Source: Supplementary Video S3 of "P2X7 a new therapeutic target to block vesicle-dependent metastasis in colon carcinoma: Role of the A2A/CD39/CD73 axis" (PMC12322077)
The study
The authors work with colon carcinoma cell lines, mice, rats and patient samples. They study P2X7, a receptor for extracellular ATP, together with extracellular vesicles and ATP/adenosine signalling in this cancer.

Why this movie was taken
It is the antagonist condition of a live confocal imaging experiment; a companion movie shows the same cell line given the agonist without antagonist. CT26 mouse colon carcinoma cells on glass coverslips were incubated for 10 min with the P2X7 antagonist AZ10606120 (5 µM), the end of which is taken as time 0, and then stimulated with the P2X7 agonist BzATP (300 µM). Red is PKH26, a plasma membrane dye. Green is quinacrine, which stains ATP and nucleic acids. Single panel, 120 frames, total length 30 min (about 15 s per frame if evenly spaced). No clock or scale bar is visible in the first and last frames, and the exact frame of BzATP addition is not stated.

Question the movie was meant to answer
How do the membrane, the quinacrine-stained content and any material outside the cells behave over 30 min when agonist is added after the antagonist?

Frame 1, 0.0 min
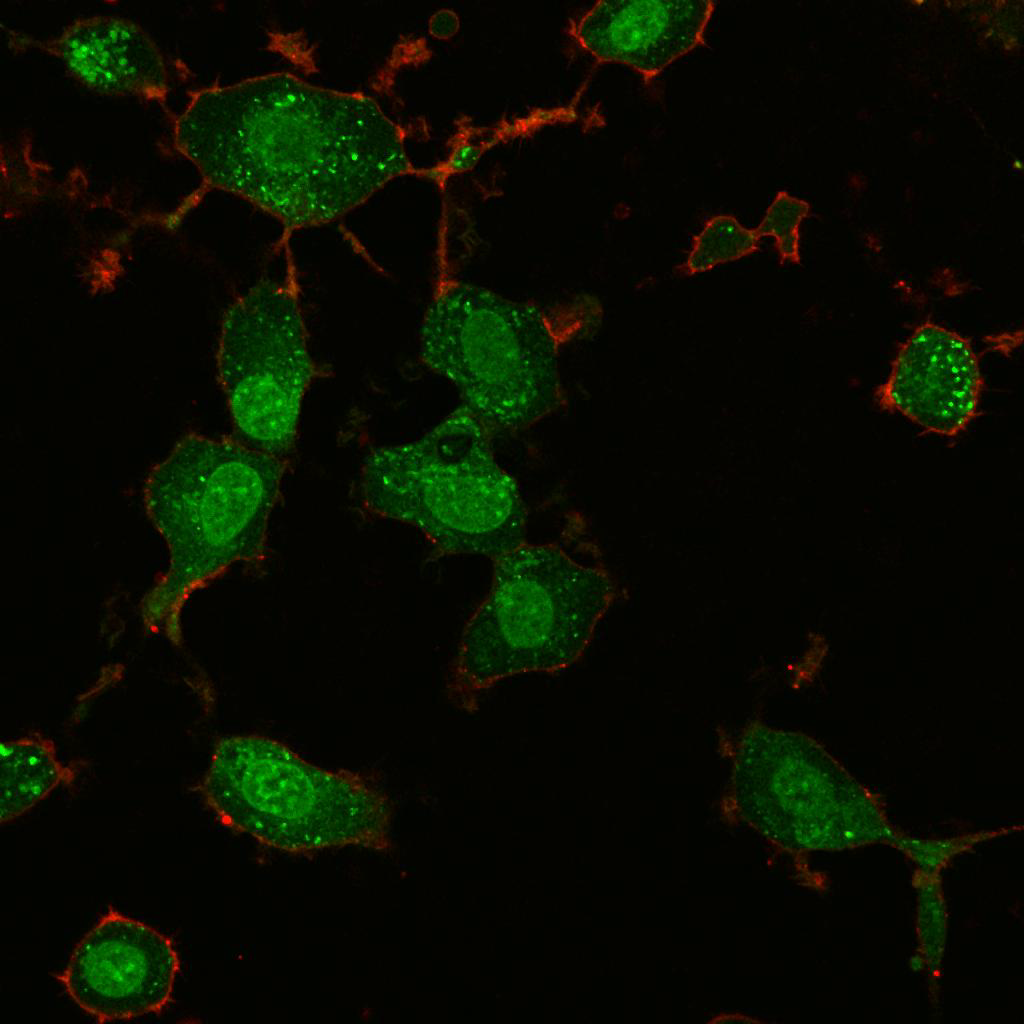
These CT26 colon carcinoma cells carry P2X7, a cation channel opened by extracellular ATP. In other cells, its opening lets in Na+ and Ca2+ and lets out K+, and strong activation can drive blebbing, vesicle shedding and ATP release. Here the cells have been given AZ10606120, an allosteric antagonist, so the experiment asks how much of the response to BzATP remains when P2X7 is blocked.

At time 0 the cells look intact and adherent. PKH26 traces a thin, continuous plasma membrane with short spikes and no large blebs, and long processes link several neighbours. Quinacrine fills nuclei, consistent with nucleic acid binding, and concentrates in cytoplasmic puncta. These are probably acidic compartments such as lysosomes, some of which store ATP; because quinacrine is a weak base, puncta alone do not prove ATP. Puncta are coarser and brighter in a few rounded cells, so the population starts heterogeneous, and one cell already holds a dye-free vacuole beside its nucleus.

Ragged PKH26-labelled membrane already lies between the cells, probably retraction fibres, migration tracks or out-of-plane edges. Two joined, thin pieces without a visible nucleus could be cell fragments or lamellae of a cell. This extracellular material predates any visible response, so only new material can count as release.

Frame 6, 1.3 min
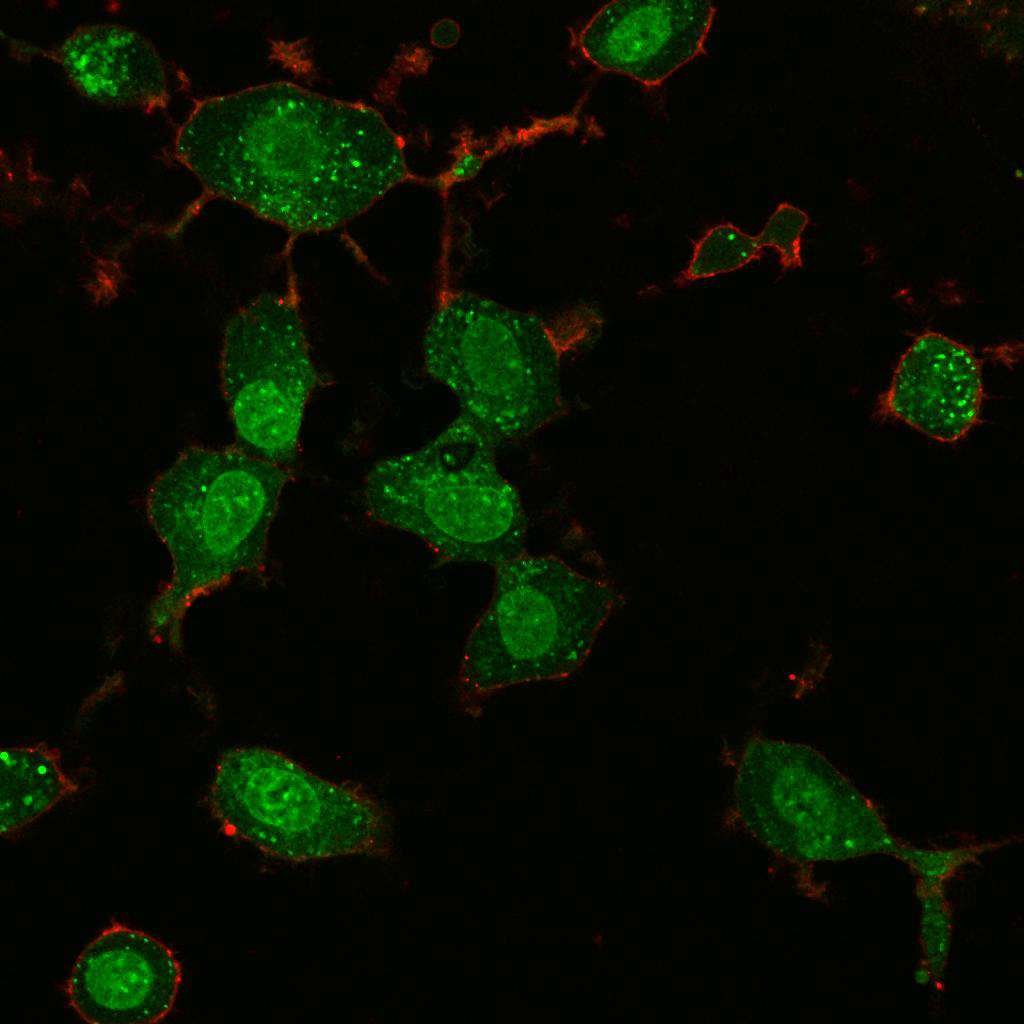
The cells show no acute response in this first 1.3 minutes: the plasma membrane stays continuous without blebs, the processes still link neighbours, and quinacrine keeps its nuclear and punctate pattern. This fits P2X7 channels staying shut, but since the moment of BzATP addition is unknown, it may simply be baseline and cannot yet be credited to the antagonist.

The clearest local activity is in the two joined, nucleus-free pieces. The smaller piece rounds its corners, while PKH26 gathers into thick folds along its short arm, probably because the edge is ruffling or retracting and stacking membrane. More quinacrine puncta come into view in the larger piece, including one near the bridge, so organelles may be moving through it or through the focal plane. These pieces therefore look like active cell parts rather than inert debris.

The whole field, including material between the cells, shifts together, so that displacement is not migration. No sustained new release is evident.

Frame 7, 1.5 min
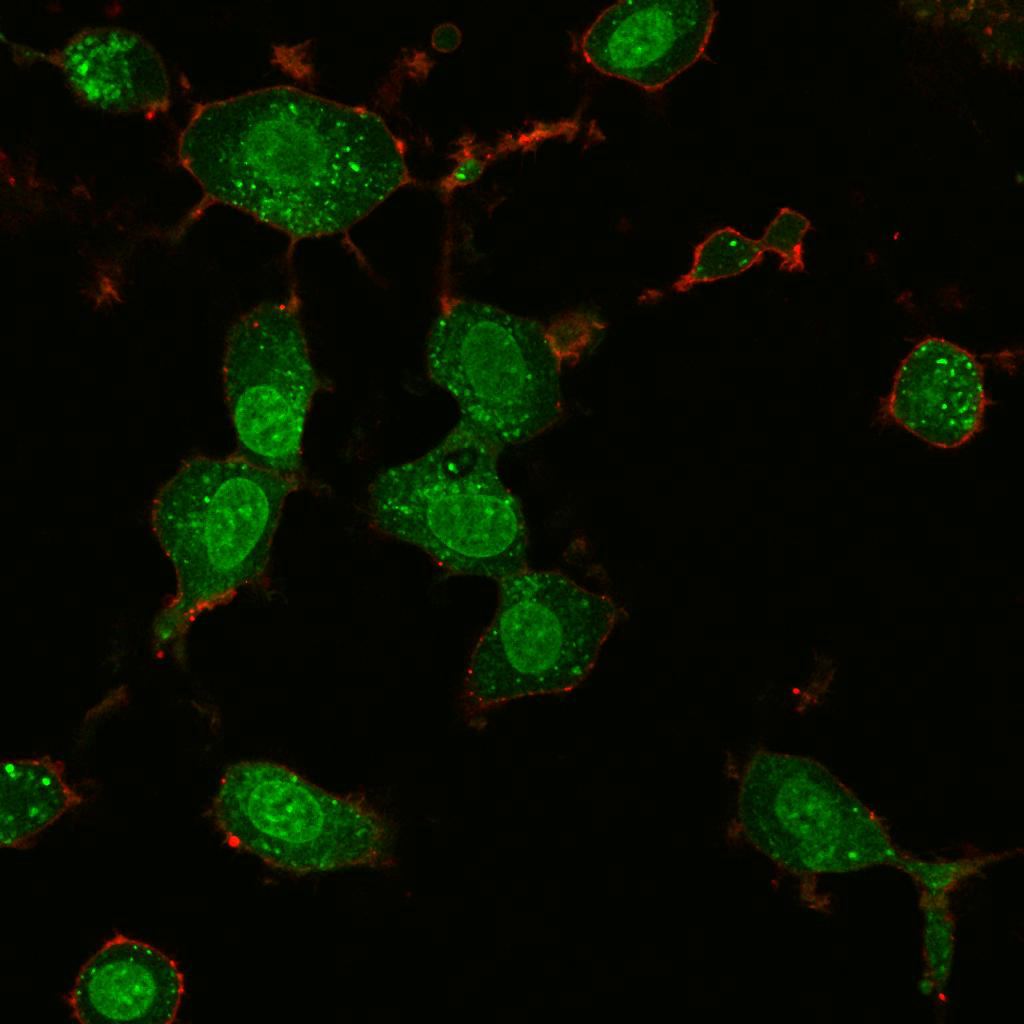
The cells still show no P2X7-type response over these 15 seconds: the plasma membranes stay continuous and free of blebs, nuclei keep their quinacrine pattern, and puncta stay inside the cells. That fits blocked channels or simple baseline, and so short a step cannot separate the two.

In the vacuolated cell, a bright quinacrine punctum now sits within the outline of the dye-free vacuole. It may be a body moving inside the lumen, or a neighbouring acidic vesicle lying above or below it, so one frame does not show fusion or uptake. The PKH26-rich folds on the smaller nucleus-free piece rearrange into loops at the tip of its arm, which supports ongoing ruffling or retraction.

The ragged membrane between cells looks fainter in several places as the whole field shifts, so a small focus change is more likely than loss of material. A new PKH26 speck near the rounded cell has no visible source and does not establish vesicle release.

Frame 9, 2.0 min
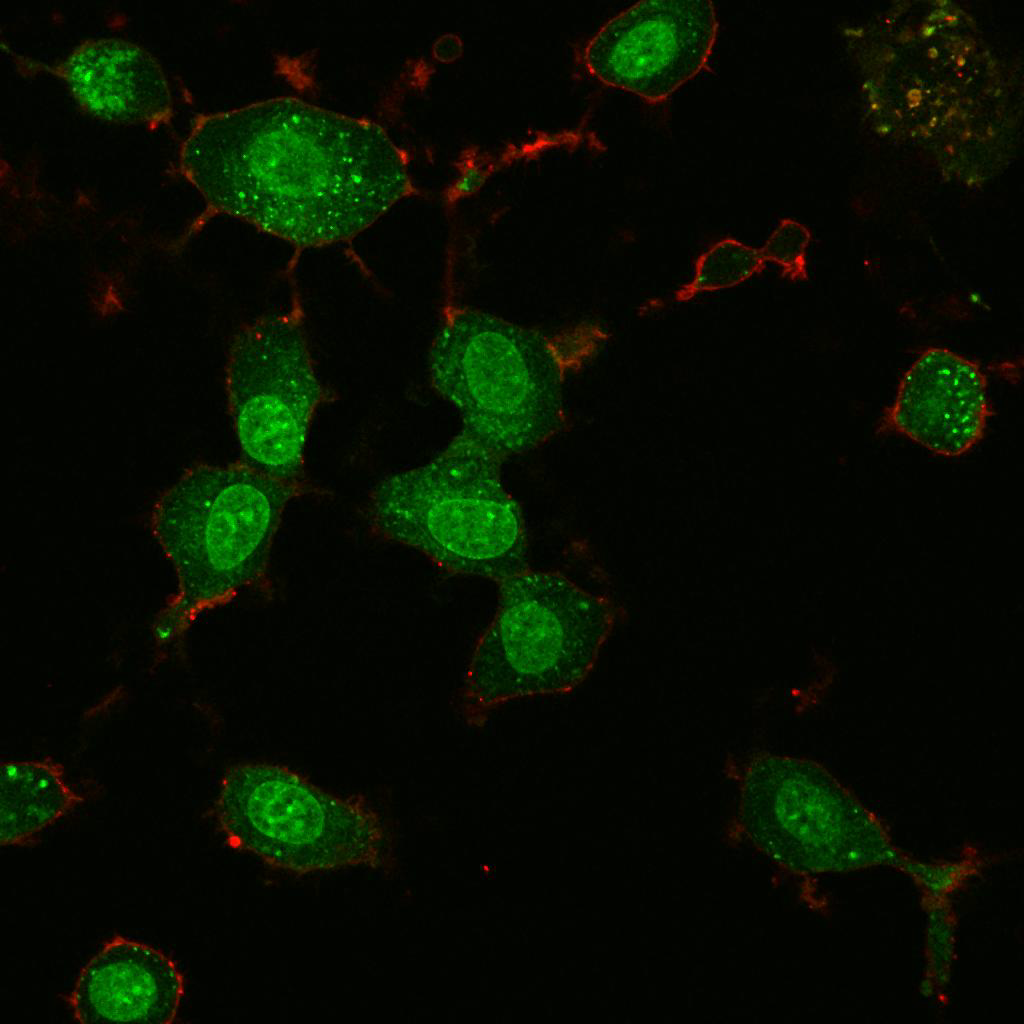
The adherent CT26 cells still show no P2X7-type response: their membranes stay smooth and their nuclei keep quinacrine. Without a known BzATP time, this remains weak evidence of block.

The loose material around them is disturbed. A detached, probably dying or dead cell, whose edge already lay at the border of the field at 0 minutes, slides in beside the upper cells, and a thin strand and a free PKH26 speck move the same way. The whole field jolts over the same 30 seconds and then stops, so a surge of fluid, perhaps an addition to the dish, is a good guess. The dead-looking cell has weak quinacrine, no clear nucleus and no continuous PKH26 outline; its rings and puncta carry both dyes, suggesting that PKH26 reached internal membranes by endocytosis or through a leaky surface. It came in this state, so no lysis is seen here, and the drifting speck cannot be counted as local release.

The smaller nucleus-free piece keeps its folded fringe, suggesting continued edge remodelling. Quinacrine puncta dim in its partner and several cells, and the vacuole becomes less distinct; with nuclei clearer, a focus shift is likelier than ATP exocytosis.

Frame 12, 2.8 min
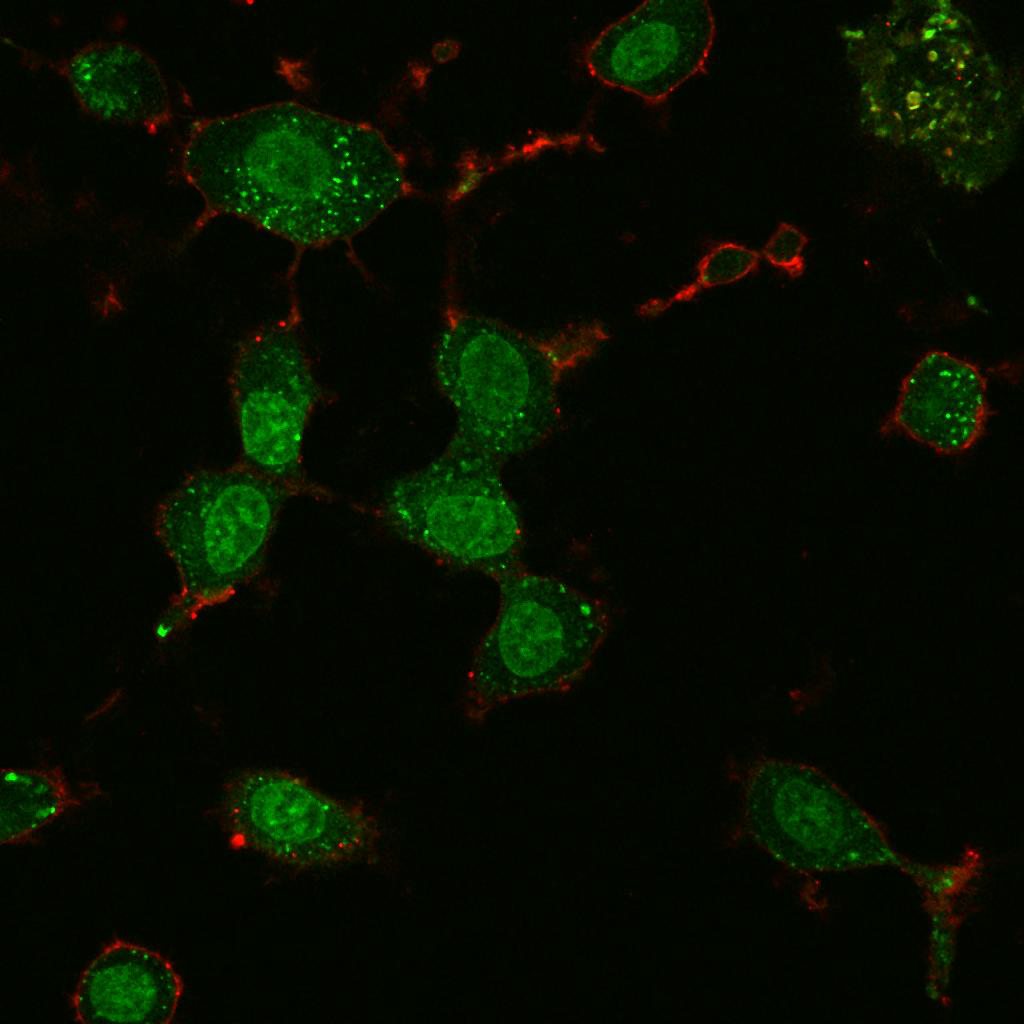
The adherent CT26 cells still show no blebbing or swelling, and quinacrine remains in nuclei and puncta. Its nuclear signal dims by about a quarter from its brief peak at 2.0 minutes while puncta sharpen in the large linked cell. The puncta that faded earlier are therefore not simply lost by exocytosis; a focus change fits better.

The dead-looking cell now stays in place, so it has probably settled, and its quinacrine brightens strongly while that of the living cells falls. Dye entering through leaky membranes and binding inside would do this; settling into focus may add to it. The PKH26 speck that moved in with it also comes to rest, which fits loose material carried by fluid rather than continuing release.

A thin PKH26-lined process becomes visible from the junction of the left cell pair, lengthening stepwise until it nearly meets the middle cluster. It may be an extending filopodium or tether, but a bridge coming into focus is equally plausible because several cell outlines change too.

The smaller nucleus-free piece changes more clearly: its fringe compacts into a thick PKH26 band and its link to the larger piece thins, suggesting retraction without proving separation.

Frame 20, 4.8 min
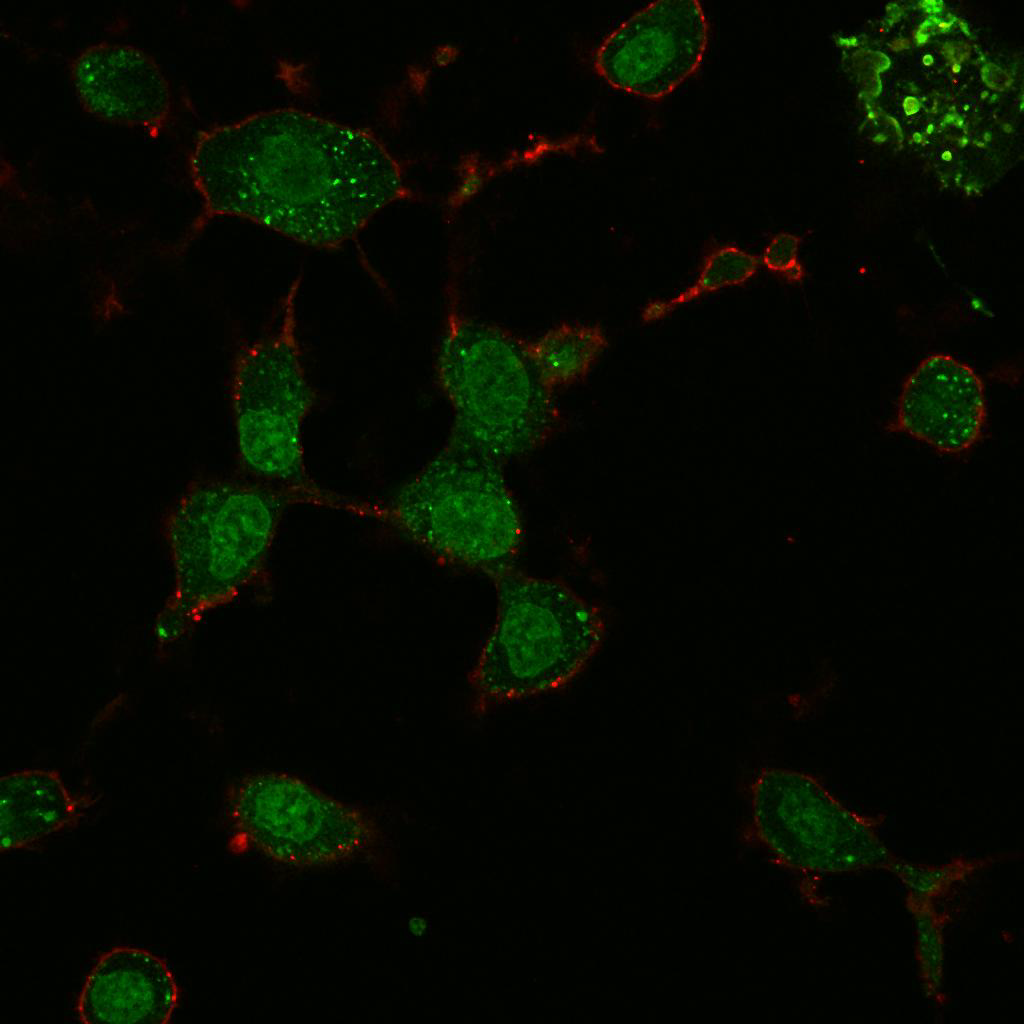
The adherent CT26 cells still do not bleb or swell, but their nuclear quinacrine, steady until about 4.3 minutes, has just begun to fall, losing roughly a fifth by 4.8 minutes. The agonist-alone companion movie starts the same fall at nearly the same time, so an experimental step shared by both is a likelier trigger than P2X7 block.

The cell edges are remodelling: the PKH26-lined bridge from the left pair now reaches the middle cluster and carries beads, while the process of the pair's upper cell thins where it met the large cell and ends in a taper short of it. This suggests retraction, although the tether may have left the focal plane. PKH26 along several outlines becomes more beaded, perhaps through endocytosis or membrane folding.

The lobe beside the upper middle-cluster cell gains quinacrine and bright puncta, so cytoplasm and organelles may be entering it, or it is coming into focus.

The dead-looking cell keeps brightening and, after about 4.3 minutes, resolves into quinacrine-rich rings and curved sheets as the living cells dim. Dye entry through leaky membranes or settling into focus could explain this. A small quinacrine-positive body appears away from any cell; with no visible source, it does not establish release.

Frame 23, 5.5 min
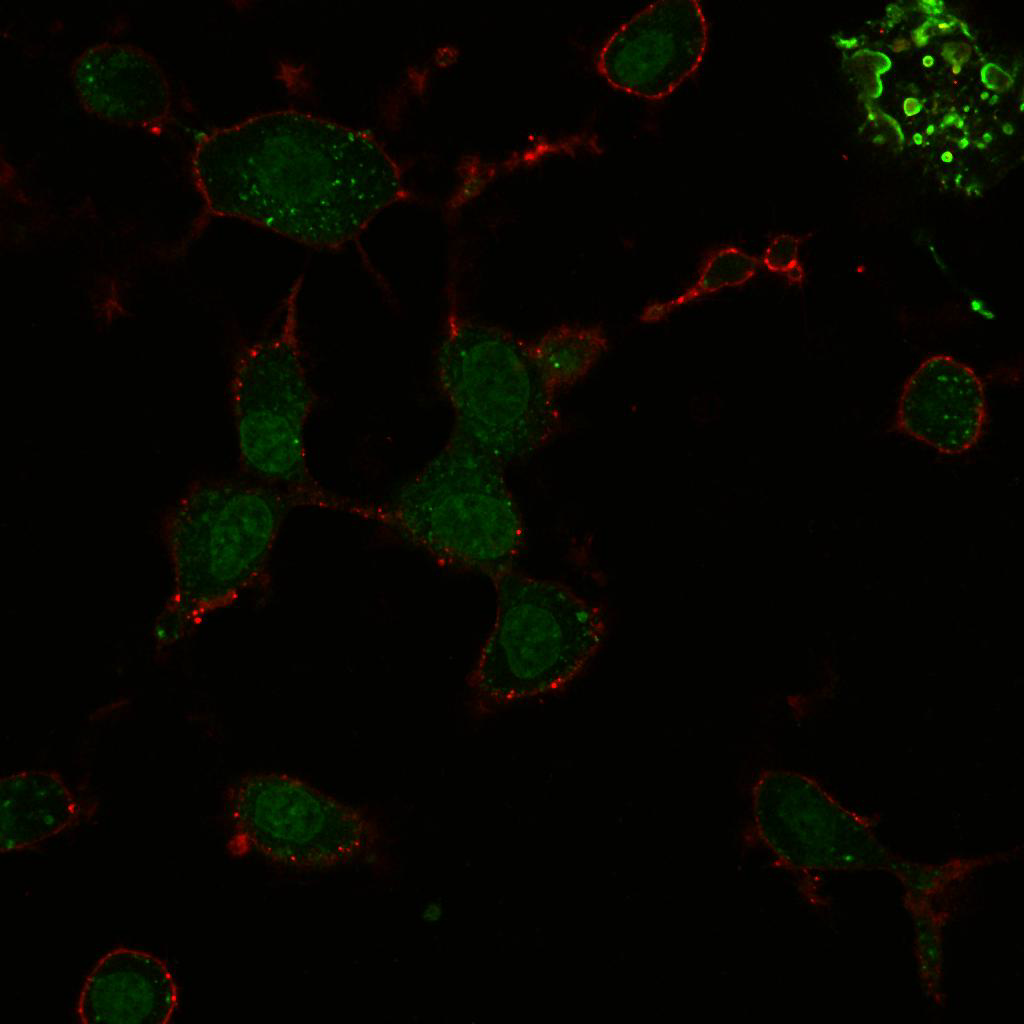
The CT26 cells are losing quinacrine signal broadly but keeping their shape. Over these 45 seconds the stain roughly halves in nuclei and dims in cytoplasm and puncta together, while PKH26 still outlines intact edges without blebs or swelling. Granule exocytosis would mainly empty puncta, so a loss shared with nuclei does not show ATP release. Bleaching is also a poor fit, because the dead-looking cell in the same scan loses less than a tenth of its signal. The haze between cells fades too, so the dye available in the medium may have been diluted or bound. The agonist-alone movie shows an equally sudden fall at this time, so the loss is not produced by blocking P2X7. Dilution by added fluid, or quinacrine binding to the negatively charged BzATP, are guesses that would act in both.

The bridge to the middle cluster persists, and the upper cell's tapered process barely moves, so rapid retraction is not supported. Beside the smaller nucleus-free piece, PKH26 resolves into a small attached loop, probably folded membrane. The small quinacrine body drifts slowly and free PKH26 specks change position between frames, so neither shows local shedding.

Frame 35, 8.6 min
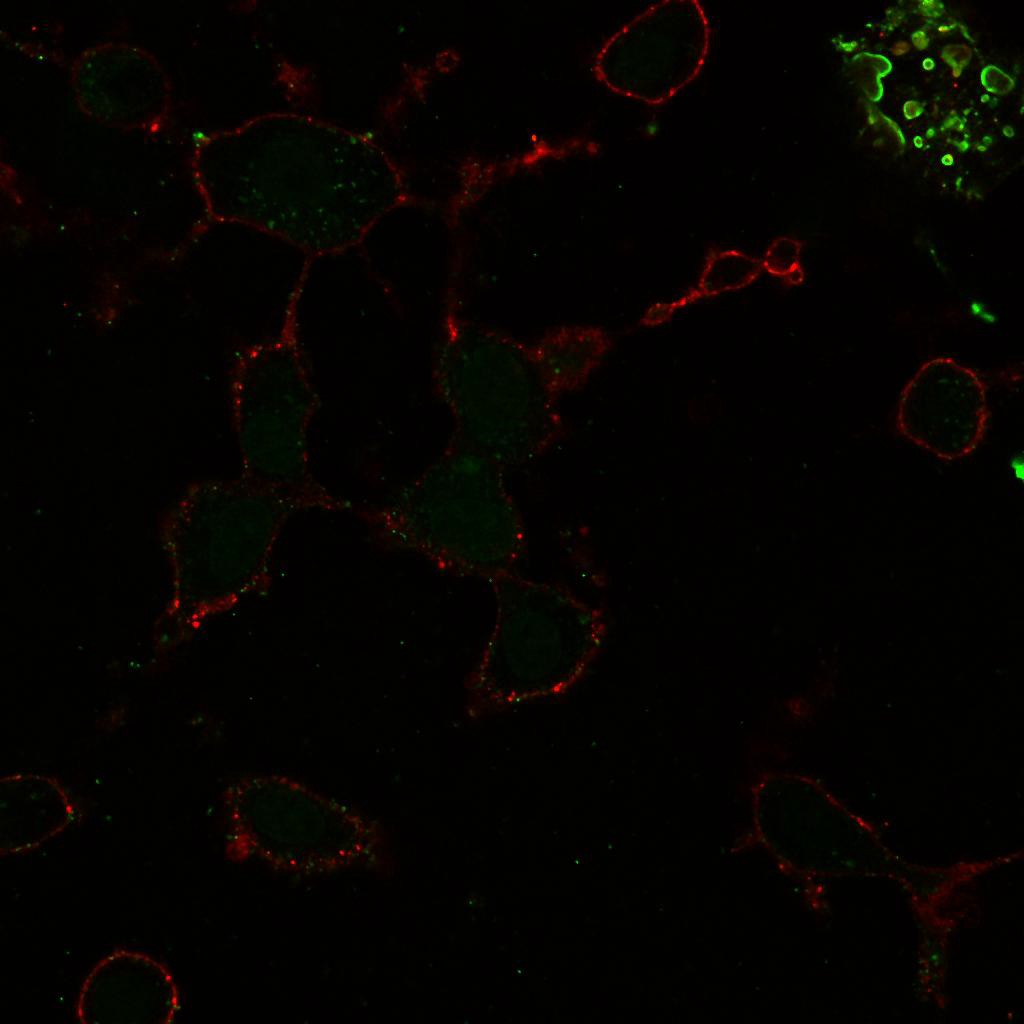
The CT26 cells keep losing quinacrine without the blebbing or swelling expected from strong P2X7 activation. Nuclear stain falls fastest in the first minute, then fades to about a tenth of its starting level, while puncta in the large cell outlast it. PKH26 outlines stay continuous, so gross rupture or focus drift alone is unlikely. The dead-looking cell loses only about a quarter of its signal over the same interval, so bleaching can explain little; dye leaving or being quenched in the living cells fits better than granule exocytosis, though some ATP release cannot be excluded.

The process of the left pair's upper cell meets the large cell again by about 6.6 minutes and stays there, so the earlier gap was not lasting retraction; it regrew or came back into focus.

Faint quinacrine flecks appear between cells and along several cell edges. They could be shed vesicles, but many lie far from any cell and no budding is seen; drifting debris or dye precipitate is equally possible. In the agonist-alone movie bright specks fill the medium within about a minute of the quinacrine fall; here only a few are that bright, a difference that fits less release under block but also less precipitate. The smaller nucleus-free piece rounds into a PKH26 ring, still joined to its partner at a narrow neck.

